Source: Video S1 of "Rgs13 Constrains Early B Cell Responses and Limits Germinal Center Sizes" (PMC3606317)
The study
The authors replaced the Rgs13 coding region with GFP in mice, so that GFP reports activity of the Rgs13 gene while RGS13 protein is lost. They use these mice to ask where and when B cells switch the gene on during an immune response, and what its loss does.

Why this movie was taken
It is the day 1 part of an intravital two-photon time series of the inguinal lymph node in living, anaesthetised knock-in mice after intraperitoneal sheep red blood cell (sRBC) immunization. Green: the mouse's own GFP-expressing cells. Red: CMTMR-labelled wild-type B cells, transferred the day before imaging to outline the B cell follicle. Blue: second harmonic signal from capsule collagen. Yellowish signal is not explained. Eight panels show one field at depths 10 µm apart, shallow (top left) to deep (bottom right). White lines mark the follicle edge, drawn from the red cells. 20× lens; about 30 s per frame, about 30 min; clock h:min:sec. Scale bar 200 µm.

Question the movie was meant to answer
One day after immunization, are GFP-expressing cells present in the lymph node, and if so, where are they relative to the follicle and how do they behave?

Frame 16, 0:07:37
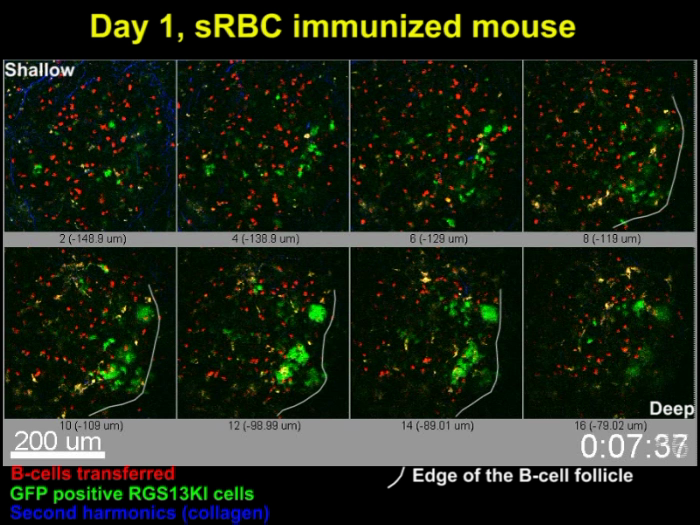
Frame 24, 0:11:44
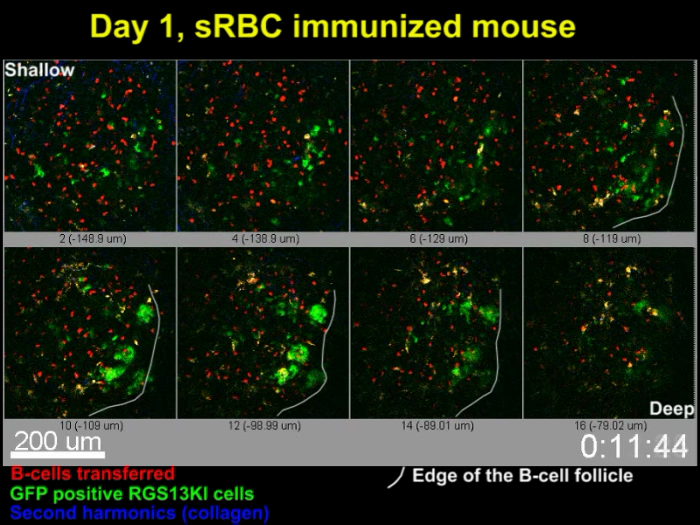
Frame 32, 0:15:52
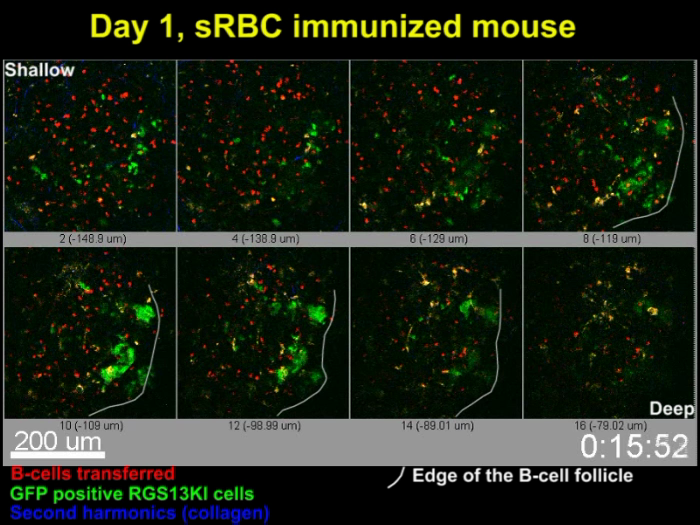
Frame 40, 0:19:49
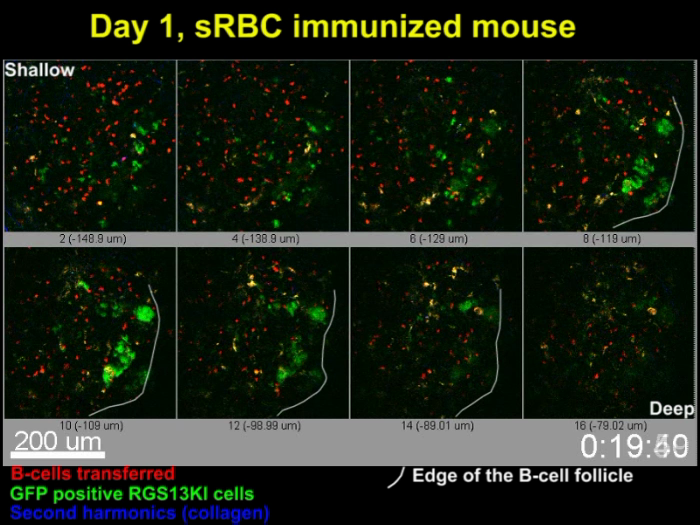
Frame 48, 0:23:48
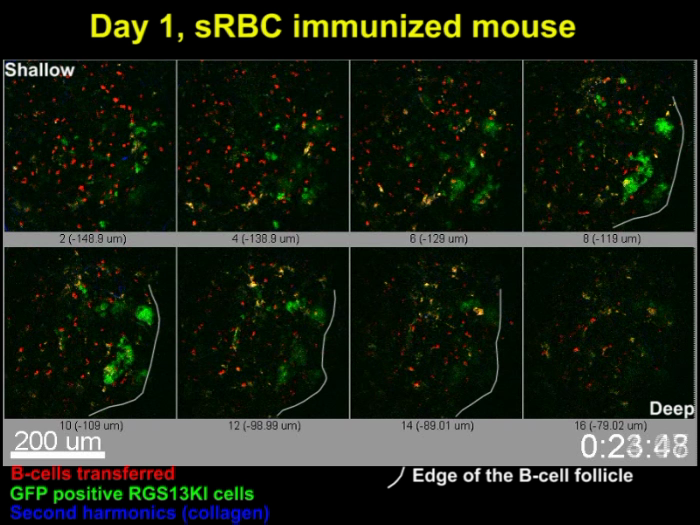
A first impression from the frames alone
A GFP-poor core opens, becomes a ring, breaks open and refills within minutes. Seen: the lobe becomes a ring of GFP-positive signal by about frames 24-29, with transferred-cell signal in or against the core. The ring opens to one side around frames 30-32, and the core has closed by about frame 40. The hollow appears in planes 10 µm apart, and drift of about 1 µm/min is too slow to make and unmake it. Inference: GFP-positive cells may part around a visiting GFP-negative cell (naive B cell, helper T cell or macrophage), or the lobe may be loosely cohesive. Transient opening could be a route by which naive cells sample or join an early focus.

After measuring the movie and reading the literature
Young B cell clusters briefly open, then refill
One day after immunization, a clump of responding B cells in one mouse lymph node opened a hole about one or two cells wide and closed it again within roughly ten minutes, and smaller openings of the same kind occur in a steadier day 2 movie, so these early clumps seem to be loose and constantly rearranging.

What cannot be settled comes first. The cause of the opening is untested: single cells in the cluster are not resolved, T cells and macrophages are unlabelled, and one event was measured closely.

A day after immunization, Rgs13-GFP cells gather in compact groups at the follicle edge. The inner lobe of one group hollows out and refills. GFP at the centre falls to a third to a half of that in the ring, from about frame 20 in plane 12 and frames 25-26 in planes 10 and 8. The hole is about 13 µm wide, room for one or two lymphocytes. It becomes a hook, then a slit, and fills around frame 40.

The main doubt was whether a fixed cavity slid through the optical planes. Tissue drifts about 1.2 µm/min, one plane per 16 frames, so a fixed hole should appear eight minutes apart in neighbouring planes. Planes 10 and 8 instead change together: correlation 0.88 with no delay, -0.74 at the drift delay. Planes 12 and 10 are less sharp (flat to lag 10) but poor at the drift delay, 0.16. Lobe texture agrees best at zero delay in all four plane pairs, while stationary objects agree best at 12-16 frames. The hole is seen in three planes, but a bright fiducial also spans three, so its true depth is uncertain.

Similar pockets, filled then hollow then filled, number three distinct events in day 1, this one included, and five or six in day 2. The day 2 movie shows no directional drift, so its pockets are not made by drift. Only this event of three in day 1 had a matching hollow in a neighbouring plane.

Did a visiting naive B cell open it? Red cells lie on the axis of the hole around frames 17-27. But red was raised before two of three day 1 openings and absent before the third, plane 12 of this event was unremarkable, and the hole outlasts visible red by about five minutes. This is no support beyond coincidence. A stationary autofluorescent object sits beside the hole; its role is unknown.

The simplest reading is that these two clusters, in two mice or sessions, are loose crowds of motile cells whose gaps come and go. The paper reports the clusters and dynamic single cells, not the openings. Motile, open germinal centres are established, and traffic between early foci has been filmed from day 3. What remains new is an earlier, minute-scale example.

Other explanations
1. GFP cells part because a transferred naive B cell enters: 0.1 as cause. For: red lies at the core axis in planes 6-10 around frames 17-27. Test run: red in the core disc from 8 frames before to 3 frames into opening, against enclosed lobe sites: 99th percentile (another event), 87th (this event, plane 10), 0 red (third event); this event in plane 12 only 60th. So 2 of 3 events had raised red, 1 of 3 none; too few, and the hollow outlasts visible red by about 10 frames. Unlabelled visitors (host B or T cells) cannot be tested here.
2. Fixed cavity carried by drift: 0.05. Against: timing across planes and pockets in undrifting day 2. For: other notches do move from plane to plane, for example hollows near (114-116,115) in plane 14 early and (116,117) in plane 8 at frames 44-50, and the 12 to 10 correlation is flat out to lag 10.
3. Stationary macrophage or stromal body as the core: 0.05. For: a yellowish speck near (103,123), about 8 µm away, moves from plane 14 to 12 to 10 with drift. Against: a fixed body should leave a fixed hole. A role as anchor is untested.
4. Display, saturation, bleaching or blur artefact: 0.05. Against: the rim stays at 120-140 in plane 10 while the core falls and recovers.

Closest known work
Nearest opened: PMC6070335 (passages), intravital imaging of early primary foci and GCs, with labelled cells moving between GC and paracortical clusters at 72-120 h. Same: early foci are not closed. Differs: later, traffic between clusters, no transient hole. What is left as new: a minute-scale opening and refilling inside a day 1 cluster, n = 1 well-measured event.
PMC3606317 (source, opened): same clusters; dynamic single cells; no opening.
PMC5165234 (opened, passages): review calling GCs less closed than thought; cites Schwickert 2007, "a dynamic open structure" by title (not opened). Mature GC.
PMC13720956 (opened, passages): GCs as confined clusters of highly motile cells. Mature GC.
PMC7614509 (opened, passages): prepositioned non-migratory follicular macrophages; bears on rival 3.

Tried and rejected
A best-hollow search gave peaks moving from plane 14 to 8, which looked like drift; inspection showed switching between different notches, so a fixed-position ratio was used. A first pocket scan counted panel edges and open borders and was dropped. The second gave 32 day 1 and 15 day 2 entries, many of them notches or permanent gaps; requiring a filled, lit site before and after left 4 and 6. That last filter loses this event in plane 8, where the lobe is dim beforehand. The earlier claim of at least 20 µm depth was withdrawn after the fiducial check.

